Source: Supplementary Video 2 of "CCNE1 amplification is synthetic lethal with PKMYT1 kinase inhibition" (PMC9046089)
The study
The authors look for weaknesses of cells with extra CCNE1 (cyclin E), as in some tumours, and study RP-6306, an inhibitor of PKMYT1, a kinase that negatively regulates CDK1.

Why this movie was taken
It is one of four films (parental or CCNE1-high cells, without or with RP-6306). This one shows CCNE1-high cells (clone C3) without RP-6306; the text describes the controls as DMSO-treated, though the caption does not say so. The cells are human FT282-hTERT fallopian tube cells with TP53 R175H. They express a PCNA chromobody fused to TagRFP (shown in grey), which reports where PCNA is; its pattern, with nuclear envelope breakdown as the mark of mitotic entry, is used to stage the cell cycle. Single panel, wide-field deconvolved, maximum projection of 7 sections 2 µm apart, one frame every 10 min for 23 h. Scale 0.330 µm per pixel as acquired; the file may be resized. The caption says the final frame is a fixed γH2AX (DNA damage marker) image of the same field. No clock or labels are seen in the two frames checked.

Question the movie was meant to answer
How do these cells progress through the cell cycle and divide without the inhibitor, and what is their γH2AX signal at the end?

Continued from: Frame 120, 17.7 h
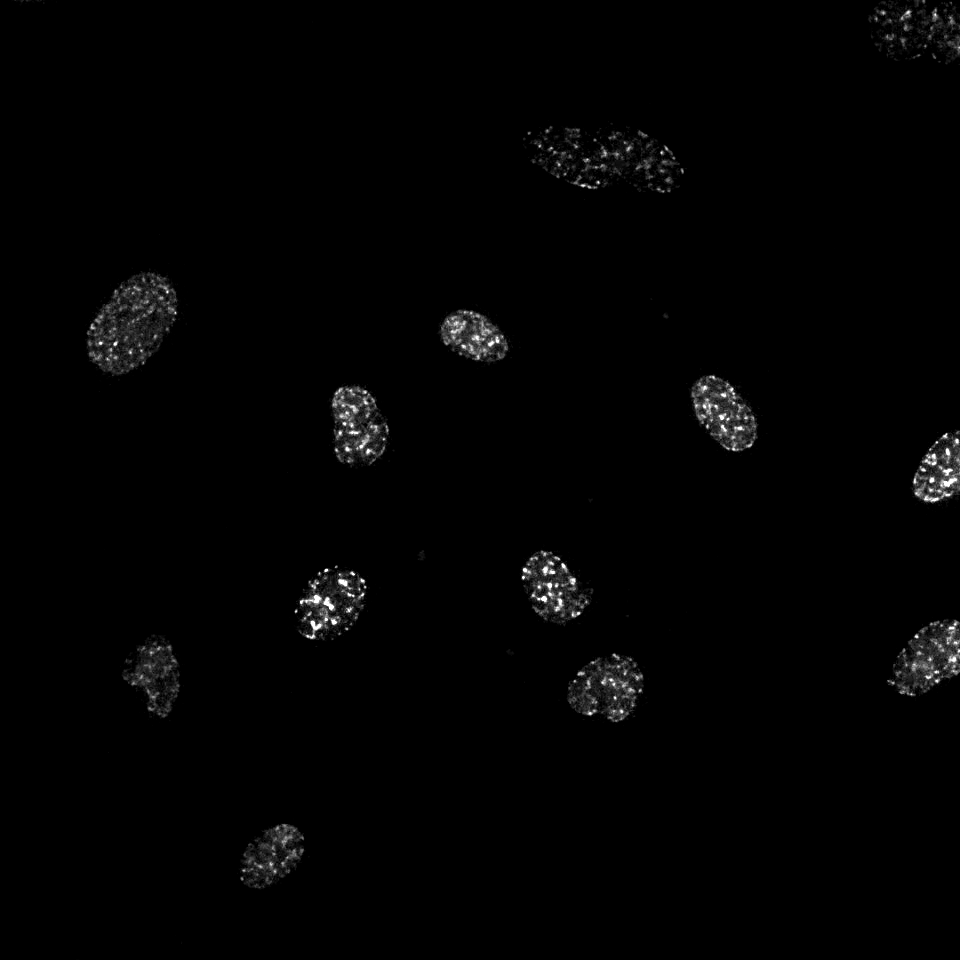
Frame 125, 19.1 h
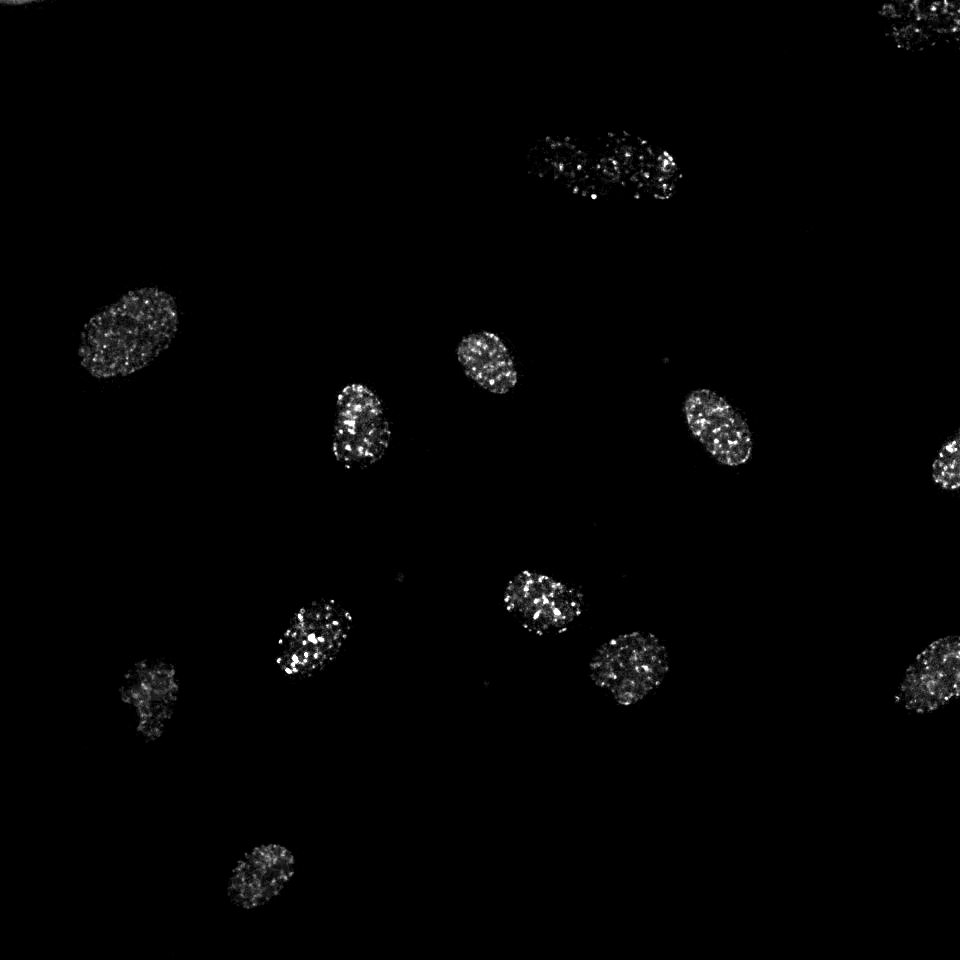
More cells are reaching late S phase, though none of the tracked daughters breaks down its envelope or fills with smooth G2 PCNA; the central sisters have now replicated for about 9.5 h.

The clearest advance is in the two faint, touching sister nuclei at the top. From frame 122 their fine speckles thin out into fewer, brighter spots, and by frame 125 the left nucleus is losing its foci while clamps still cluster in the right one. The left sister is therefore finishing replication slightly ahead. The upper notched nucleus gathers bigger clumps on a darker interior, and the left nucleus of the top central pair brightens its spots and bars along one side, so both are moving the same way. In the oval nucleus, the large clumps break into more separate, rounded spots, probably because some late domains are finishing.

The lower notched nucleus and the lower-left daughters keep fine, fairly weak foci. The far-left nucleus also shows its fine pattern, without visible progress.

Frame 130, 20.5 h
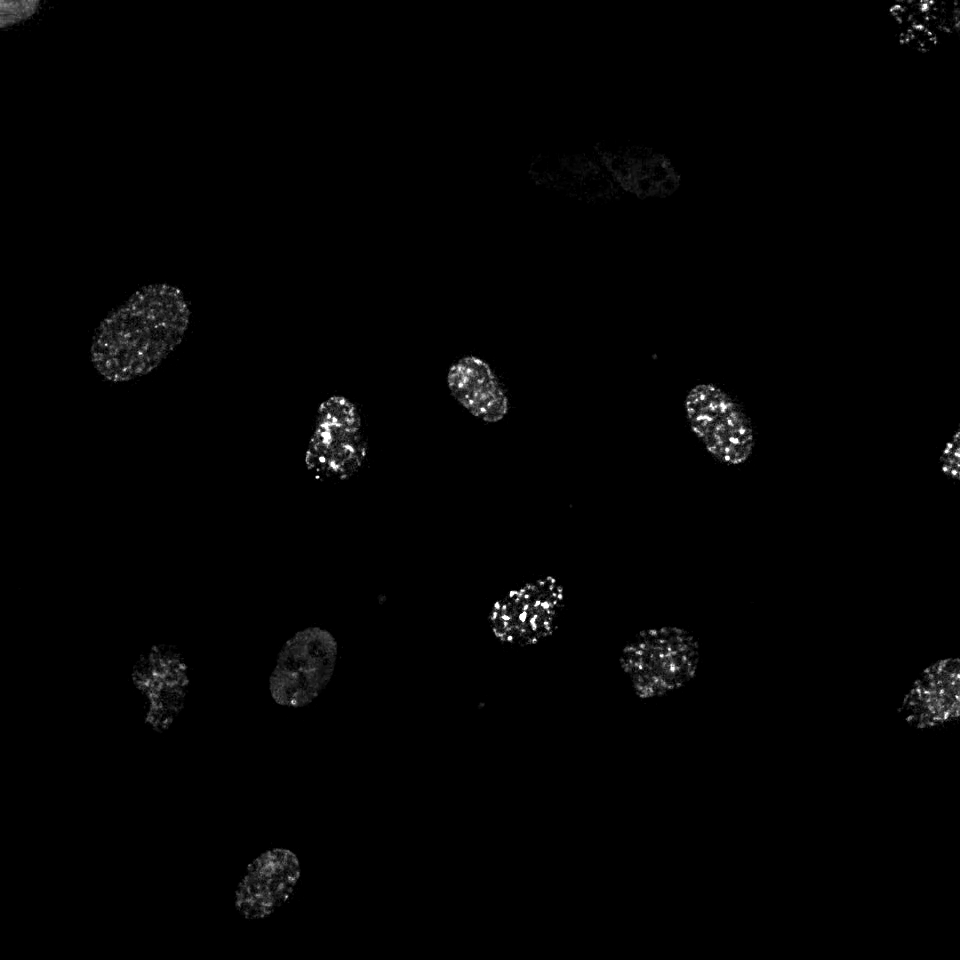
The first tracked daughter finishes replicating and enters G2. In the oval nucleus left of the notched pair, the late foci thin out from frame 127 while diffuse PCNA rises. By frames 129–130 it is smooth around dark nucleoli, with only a tiny focus or two left. Clamps therefore unload into the free nuclear pool within 20–30 min, ending an S phase of about 10 h. That falls at the lower end of the roughly 9–15 h seen in the companion film of parental cells, so S phase here is not obviously prolonged. Its envelope stays intact, so the end of replication does not trigger mitosis at once.

The two faint touching nuclei at the top also finish, the left one by about frame 128 and the right one by frame 130, roughly 20–30 min apart. The border between them is now plain.

The oval nucleus's sister, the upper notched one, keeps bright clumps on a dark interior and may be next. The left nucleus of the top central pair and the right-hand nucleus gain larger clumps and bars. The far-left nucleus still shows fine foci. A round, evenly filled body fills part of the upper-left corner at frame 130 only, possibly a mitotic cell mostly out of view.

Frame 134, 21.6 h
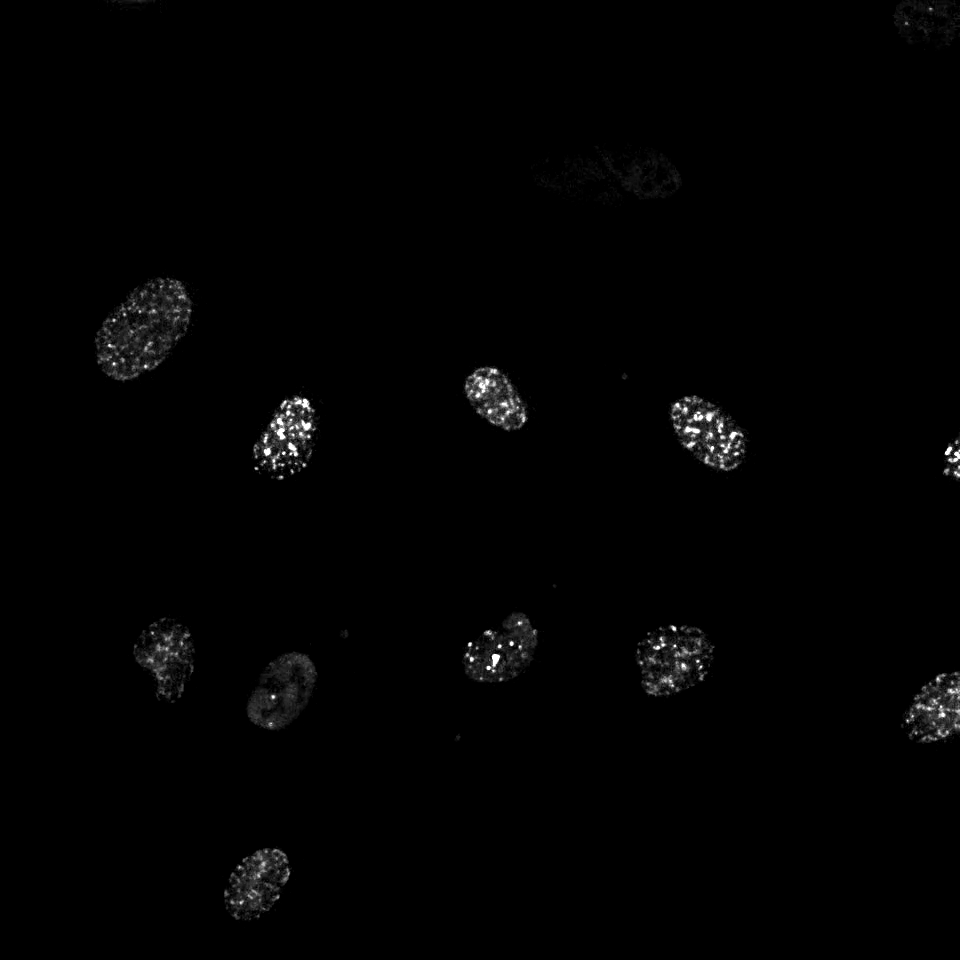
Two more nuclei approach the end of replication. In the upper notched nucleus, most late foci vanish from frames 132 to 134, first around the side lobe, while diffuse PCNA rises to reveal the whole nucleus. About a dozen spots and one large wedge-shaped clump remain, probably the last heterochromatin domains, or partly a chromobody aggregate. A faint nucleus of the touching pair in the upper right corner changes over the same 20 min, from bright clumps to nearly even PCNA with a couple of small foci. S phase therefore ends abruptly once the last domains finish, after about 11 h in the notched nucleus.

The oval nucleus, its sister, stays smooth and intact for about 40 min more. The original cells here spent roughly 1.4–3.2 h in G2, so this wait is ordinary and does not yet test whether CDK1 is held back. It shows two small bright spots, one at the rim and one inside, which could be residual repair or replication sites, or aggregates.

The left nucleus of the top central pair breaks its large clumps into more rounded spots, as the oval nucleus did before finishing. The far-left and lower-left nuclei keep fine foci.

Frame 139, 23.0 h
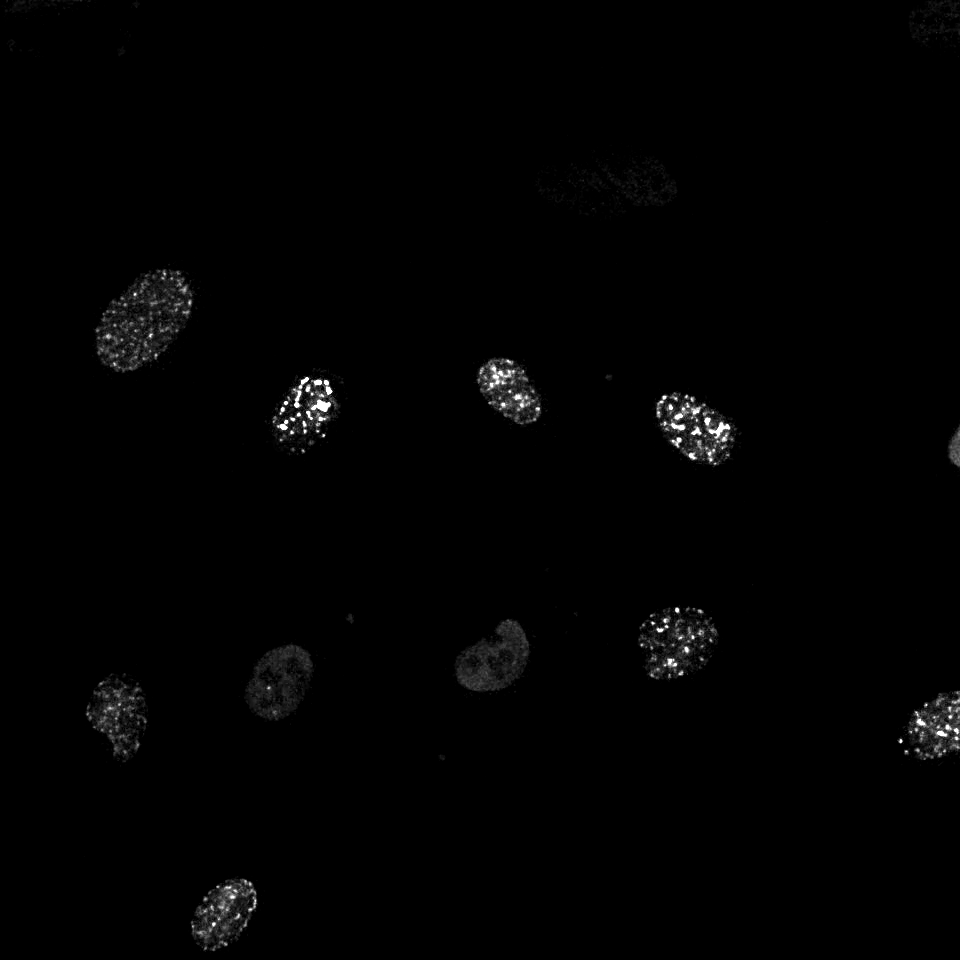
Two more daughters finish replicating and enter G2, still without mitosis. In the upper notched nucleus the remaining small foci vanish by frame 136, and the large wedge shrinks and is gone by frames 137–138, leaving smooth PCNA around dark nucleoli. The wedge was therefore probably a last replicating domain, not an aggregate, and S phase lasted about 11.5 h, over 1 h longer than in its sister, the oval nucleus. The nucleus cut off by the edge beside the right-hand cell changes even faster, from bright clumps at frame 135 to smooth PCNA at frame 137.

The oval nucleus has stayed intact for about 1.5 h after finishing. The original cells took about 1.4–3.2 h, so it is probably in a normal G2 and mitosis may simply not be due. Its small spots persist, so they are probably aggregates or lasting repair sites.

The left nucleus of the top central pair merges its spots into larger clumps at one end as the other darkens, so it may be next. The far-left nucleus keeps fine foci to the last live frame, without visible completion. Whether these S phases leave DNA damage awaits the γH2AX image.

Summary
Cyclin E–CDK2 promotes entry into S phase, while PKMYT1 and other controls restrain cyclin B–CDK1, which triggers mitosis. PCNA reports both steps: it gathers at replication sites and disperses at nuclear envelope breakdown. Frames are 10 min apart, so these notes cover the last 13.8 h of the 23 h recording (frames 56–139), and the printed hours are stretched about 1.7-fold. Six of the seven original cells had finished S phase 1.4–3.2 h before mitosis. Five divided by frame 67, each within 10–50 min of envelope breakdown. The sixth showed a probable metaphase plate and took about 50–70 min, then probably divided at the field edge.

The ten tracked daughters regained PCNA foci after a G1 of only about 1.3–2 h. Fine foci later gave way, out of step between cells, to fewer, larger clumps, consistent with late-replicating heterochromatin. Between frames 128 and 137 three daughters lost these clumps and became smooth, probably G2, after about 10–11.5 h of replication. The other seven still had foci at frame 139, and no tracked daughter entered mitosis. The far-left cell showed foci throughout.

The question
The movie answers it for these few cells. Without inhibitor, CCNE1-high cells finish replicating, pass through G2, divide without prolonged arrest and re-enter S phase quickly. No tracked cell with replication foci breaks down its envelope. The daughters that finished S waited at most about 1.5 h before filming ended, within the G2 length of their mothers, so this wait is not evidence of extra restraint; the film does not measure CDK1 or PKMYT1.

The γH2AX image is the last frame of the file (frame 140). The signal is weak and focal: after alignment most labelled nuclei hold 0–21 foci, with none evenly filled. The far-left nucleus holds about 65, the highest even for its area. If display scales match, this is dimmer than in the parental control. The RP-6306 film of CCNE1-high cells instead ends with bright, fragmented nuclei.

In the parental control film, G1 lasts about 4.6–9.3 h and S phase about 9–15 h. Cyclin E therefore probably shortens G1, while these few cells give no sign that it lengthens S phase.

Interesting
1. The far-left nucleus keeps foci for all 23 h, grows by about half in area, never shows the late clumped pattern and carries the most γH2AX foci. This fits stalled or stressed replication: in HeLa cells, low-dose hydroxyurea likewise holds PCNA in fine, scattered foci for many hours (PMC3447815). Copying extra DNA remains possible. EdU pulses with DNA content and phospho-RPA staining would separate these.

2. Sisters start S phase nearly together but may finish apart. The oval and upper notched nuclei, both daughters of the central cell, finish over 1 h apart; of the upper-right cell's daughters, one is smooth by frame 137 while the other keeps bright clumps. Inherited DNA damage or unequal replication factors could explain this. Lineage tracking with a 53BP1 reporter would test it.

3. The faint upper pair are probably sisters. They formed in a clear division at frame 37, moved back into contact by about frame 64, and finished replicating within 20–30 min of each other. Their contact could mean neighbouring cells or late failure of abscission that left a binucleate cell. A similar touching pair lies in the upper right corner. A membrane marker would decide.

